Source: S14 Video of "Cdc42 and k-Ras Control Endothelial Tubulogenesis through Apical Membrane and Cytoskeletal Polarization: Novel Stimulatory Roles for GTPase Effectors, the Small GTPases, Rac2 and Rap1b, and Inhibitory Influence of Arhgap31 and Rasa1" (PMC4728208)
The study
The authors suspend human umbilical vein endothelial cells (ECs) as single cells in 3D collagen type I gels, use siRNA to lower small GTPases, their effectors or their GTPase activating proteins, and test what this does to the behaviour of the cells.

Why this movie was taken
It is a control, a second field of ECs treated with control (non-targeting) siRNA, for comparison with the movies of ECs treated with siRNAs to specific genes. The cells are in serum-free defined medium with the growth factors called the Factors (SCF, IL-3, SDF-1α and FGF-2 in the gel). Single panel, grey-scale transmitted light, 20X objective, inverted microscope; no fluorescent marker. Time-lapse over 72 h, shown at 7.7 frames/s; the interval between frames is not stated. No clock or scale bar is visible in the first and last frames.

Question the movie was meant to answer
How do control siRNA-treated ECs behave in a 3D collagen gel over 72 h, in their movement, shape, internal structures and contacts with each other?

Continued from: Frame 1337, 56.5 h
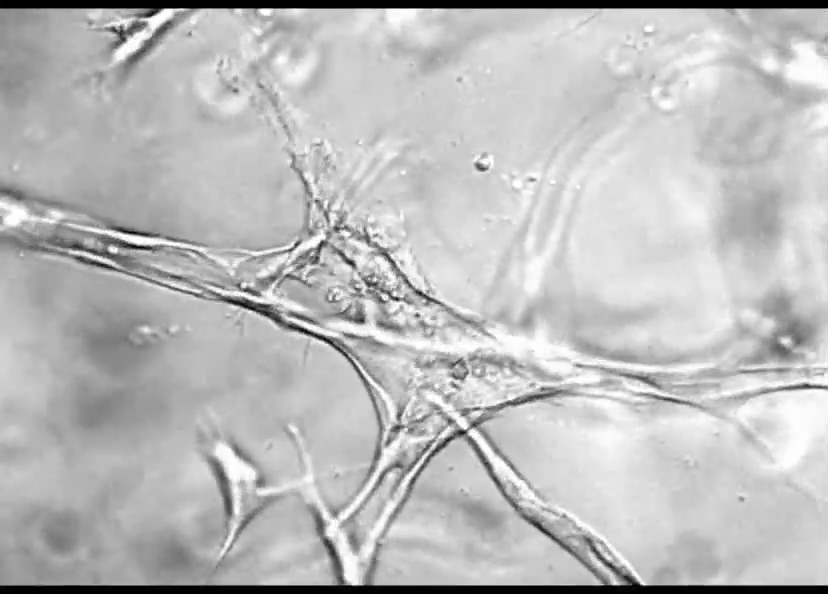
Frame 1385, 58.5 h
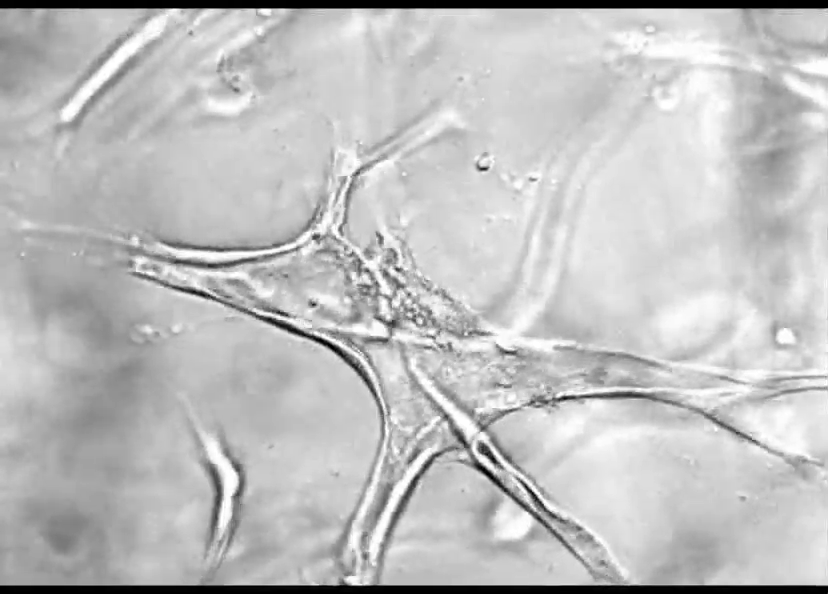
The hub is swapping outgrowths again: it withdraws its left arm and rebuilds an upper one. The left arm's broad end lets go near the field's edge around 56.8 h and retracts steadily until about 58.1 h, leaving a thin trailing strand, which suggests failed adhesion followed by actomyosin contraction. Meanwhile the frayed upper thread disappears, fine spikes replace it by 57.1 h, and one widens into a forked arm by 58.1 h, probably through Rac- and Cdc42-driven actin growth. The right arm's side branch also advances, with a spiky tip that straightens toward the field's edge.

The cell from below stays attached and slides its tip deeper over or into the hub. A dark-rimmed clear space appears in its shaft by 58.1 h, perhaps a vacuole or a fold. The lower arm's spike loses the small cell and retracts.

The dark knot stalls and then becomes indistinct, so its steady transport did not continue. The hub's upper edge crumples, then flattens into granules and small compartments without a lumen.

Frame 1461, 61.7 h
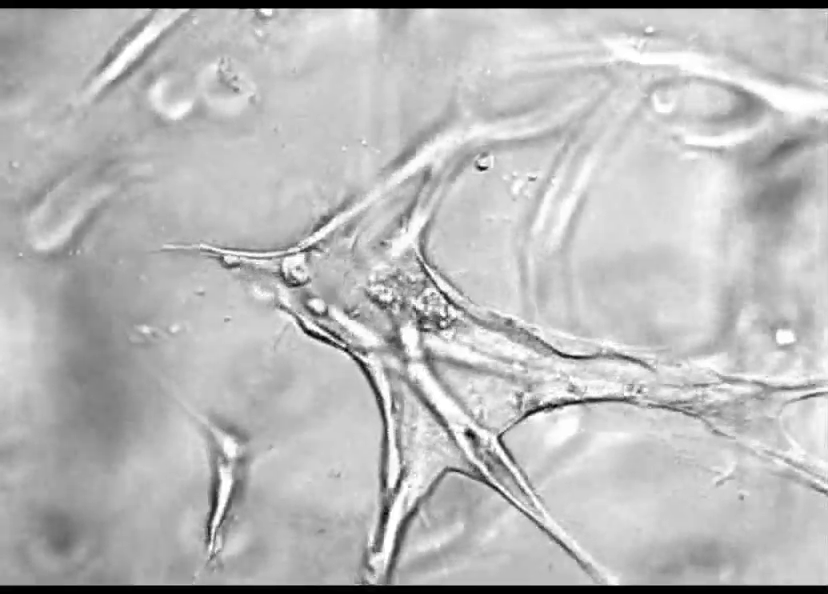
The hub is swinging its main axis from the left arm to the upper arm. The fork's left prong crumples into a granular knot at 59.0 h and is drawn back into the base by 60.1 h, while the other prong lengthens, gains a second strand and reaches toward the blurred upper-right structures by 61.7 h; contact there is unproven. The left arm keeps retracting, and its lower border lets go by about 61.1 h, leaving rounded bodies, probably blebs or vacuoles. Smooth concave edges now join its remnant to the upper arm, as expected if actomyosin tension runs through newly joined cells.

The cell from below is integrating: cell sheets bridge its shaft to the right and lower arms, and its two borders spread around a widening clear region, perhaps a lumen or a thin web. Granules sweep toward the right arm by 59.5 h, then regroup into two clusters of small compartments.

Within the upper-right paired borders, the bright body withdraws from the right arm yet the borders remain, strengthening the tunnel reading.

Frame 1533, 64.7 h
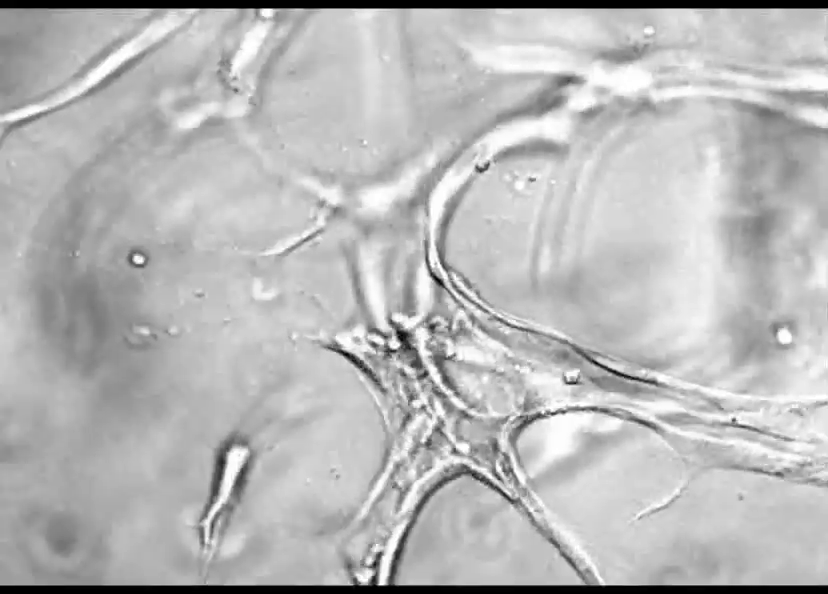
The hub is collapsing inward while its upper arm becomes a load-bearing cable. The arm's left strand snaps by 62.2 h, so the tension link I saw to the left remnant did not last. The remaining strand thickens and by 64.7 h runs as a smooth curve from the right arm to the bright upper-right structure. This strengthens the case for a contact there, though the structure's different focus leaves it unproven.

Freed of that link, the left remnant forks and withdraws from its old tip. By 64.2 h it forms a three-pronged body above the hub, joined to it by blurred strands, so a cell is probably migrating out of the sheet along a new axis.

The small compartments gather into a dark knot as the sheet crumples into cord-like folds, probably through actomyosin contraction. The clear region in the lower cell's shaft is lost among these folds, favouring a web over a lumen. The lower arm frays at its left border, while the small lower cell shortens, still unattached.

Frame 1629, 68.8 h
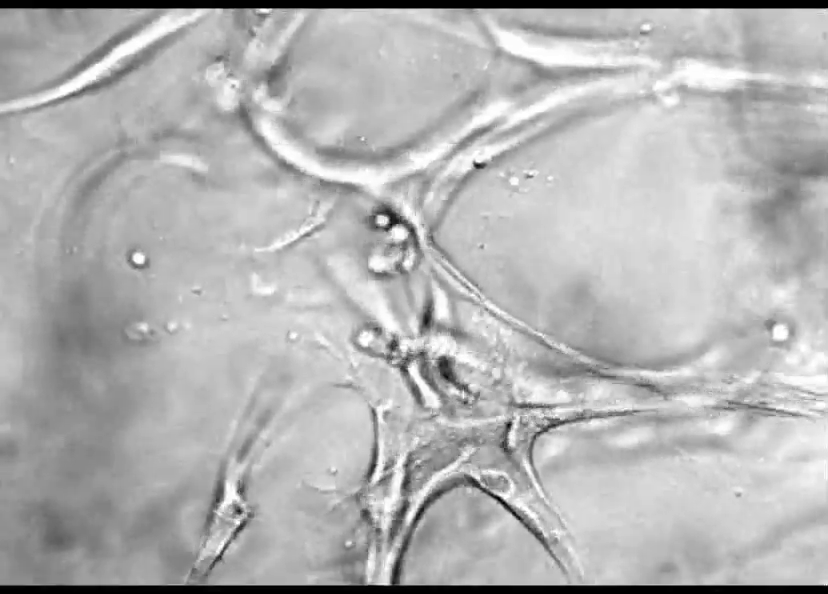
The hub is handing its upper cells over to a larger network. The three-pronged body's sides lengthen into a smooth arc linking the upper-left and upper-right cords by 66.1 h, and the arc thickens by 68.8 h. This supports my reading that a cell was leaving the sheet, and makes contact with the upper-right structure more likely. The upper arm grows a spike across the arc from 66.8 h; by 68.8 h the spike has gone and the arm runs into the arc, probably joined through cadherin contacts under actomyosin tension. The body's old left process stays behind, cut off, as residue or a matrix track. The paired borders at upper right are gone by 65.4 h, so if they were a tunnel it did not outlast the pull of the new cable, unless it only left focus.

The dark knot splits: one cluster of rounded compartments rises to just below the arc at 67.4 h, drops back by 67.9 h and is up again by 68.6 h, while the other stays in the hub. Such quick reversals suit bodies tugged by their tethers better than a cell crawling outward. Neither enlarges into a lumen, and vacuoles, blebs or dying cells all remain possible.

The hub's left spike shortens by 66.8 h, regrows weakly near 67.9 h and is faint at 68.8 h. Its lower centre flattens into a thin sheet, and the right arm slims. The small lower cell re-extends at both ends, still unattached.

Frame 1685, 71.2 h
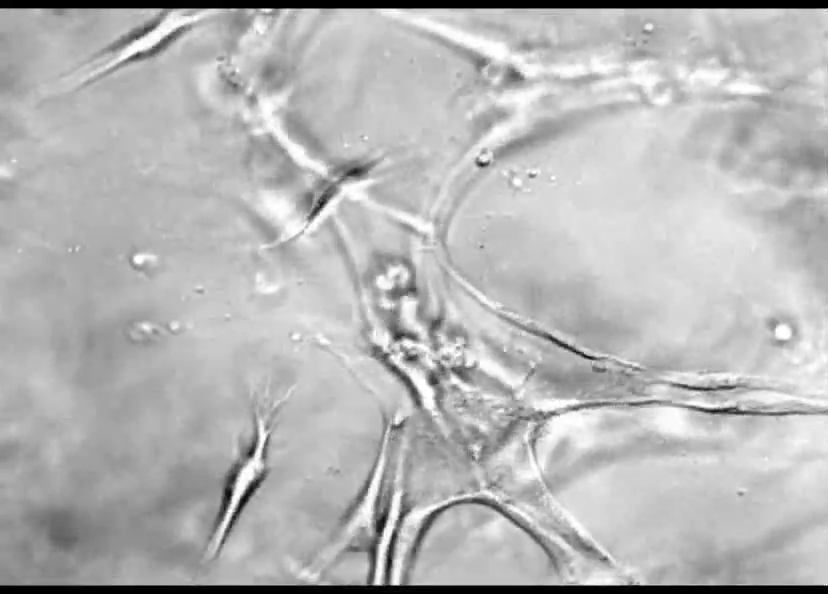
The network is still swapping links in its last hours, and the arc between the upper cords does not hold. Its right limb thins and pulls away at 69.2–70.0 h, and the left limb straightens into a taut cord ending on the upper arm, probably as actomyosin tension shifts to the surviving contact. That cord slims by 71.2 h. A blurred body, apparently from the upper-left cord, nears the cut-off old process at 69.2–70.4 h. By 71.2 h a dark spindle lies along it and across the cord, favouring a reused matrix track over inert residue.

The upper compartments sink back and rejoin the hub cluster, again unlike a cell migrating outward. A smooth border forms to their left from 70.4 h, flanking them with paired borders: an early lumen, or cords around a web.

The upper arm lets go of the right arm by 70.4 h and reconnects by 71.2 h. The lower arm splays a new leg, and the small lower cell shortens into a spiky-tipped spindle, unattached. These control cells remain motile and network-forming, without a proven lumen.

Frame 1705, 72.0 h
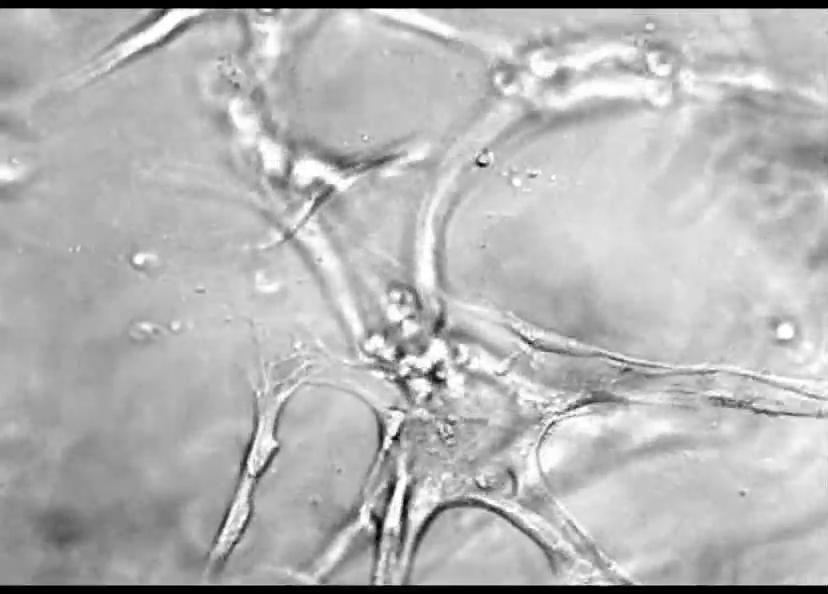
The network redistributes its tension once more, and the small lower cell links to it again. Between 71.3 and 71.5 h the cord from the upper left lets go of the upper arm, and the right arm's upper border slips from the same junction toward the hub. Such abrupt loss suggests weak cell contacts failing under actomyosin pull. The upper arm then straightens into a smooth column running into the hub, while the border to its left thickens into a second column by 71.6 h. These now look like two separate cords around a gap, so I no longer favour a lumen between them. Each has parallel borders, but whether either is hollow is unproven.

The upper-right cord changes most in shape: a segment opens into two bright borders around a darker gap by 71.6 h, with rounded bodies at its ends, and the gap is still there at 72.0 h. This is a candidate lumen, but it lies out of focus, and two cells pulling apart would look similar.

The small cell's spiky tip gains a thin bridge to the hub by 71.6 h, which becomes a smooth arch by 72.0 h, probably a tensed new junction. The rounded compartments compact where the columns meet, still without fusing. Control cells thus end as a connected but actively remodelling network.

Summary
Single endothelial cells build a network in collagen by protruding, pulling and joining. Rac- and Cdc42-driven actin, actomyosin tension, cadherin junctions and MT1-MMP probably drive this, though none was labelled. At 0 h the cells are mostly rounded or spiky, and some lie in a loose chain. By 13.5 h neighbours have bridged into one multicellular cord, which nearly parts at 14.2 h and becomes a branched hub by 25.4 h as new cells dock.

From 31 h the hub repeatedly spreads, extends arms and withdraws others. A cell from above is drawn onto a new arm by 33.8 h. A loop closes near 35 h and opens by 36.8 h. The centre thins by 46.1 h, reknits, frays again and closes by 48.9 h as a lone cell docks. A cell from below makes a lasting contact at 53.1 h. The left arm retracts after 56.8 h, and the main axis shifts upward by 61.7 h. An arc linking the upper cords forms by 66.1 h and fails by 70.0 h. At 72 h the network is connected and still remodelling, with smooth, parallel-sided cords but no proven lumen.

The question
The movie answers this partly. Movement and shape are clear: cells stay motile throughout, changing between round, spindle, branched and sheet-like forms (0.0, 31.1 and 61.7 h). Contacts are also fairly clear: single cells become multicellular cords and a hub (13.5–31.1 h), while individual links form and break up to the end (46.1–49.2 and 70–72 h). Contacts between structures in different focal planes are less certain.

Internal structures are unresolved. Rounded compartments recur from 30.5 h and are prominent at 72.0 h, but I never saw them fuse into a lumen. The best candidate lumen is a segment of the upper-right cord that opens between two bright borders at 71.6–72.0 h, out of focus. The authors describe another control field as reaching tubes with defined lumens, so some of these cords may be hollow. Parallel borders alone do not show it: they also appear in the Rasip1-knockdown movie, which the authors describe as cords with no defined lumen space. One unlabelled plane cannot separate these, and one field cannot show how typical this is.

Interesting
1. Parallel borders outlast the cell body between them at upper right (49.2–64.6 h), a cell re-enters there by 52.4 h, and the borders are gone by 65.4 h. Processes also return to the residue of a departed cell at about 10 and 16 h. Emptied matrix tunnels may guide later cells; in other work, MT1-MMP makes such tunnels and cells then move in them without it (PMC9441561). I am moderately sure, since thin, out-of-focus cells could look similar and the loss could be a focus change. Labelled collagen, a membrane marker and MT1-MMP inhibition would test it.

2. Rounded compartments cluster, thin out and regroup at the hub without visibly forming a lumen, and late on some rise and fall within an hour. They could be vacuoles stalled before fusion, blebs or dying cells; I am unsure. In other work, cells keep unfused vacuoles when MT1-MMP activity is blocked (PMC7307772). Fluorescent dextran added to the medium, a caspase reporter and confocal sections would separate these.

3. Arms are often lost as others grow, for example left to upper between 56.8 and 61.7 h. Tension or a shared pool of cells may make arms compete. The timing is visible but causation is a guess. Laser-cutting one arm, with myosin inhibition and nuclear tracking, would test whether release of tension or redistribution of cells promotes growth of the others.

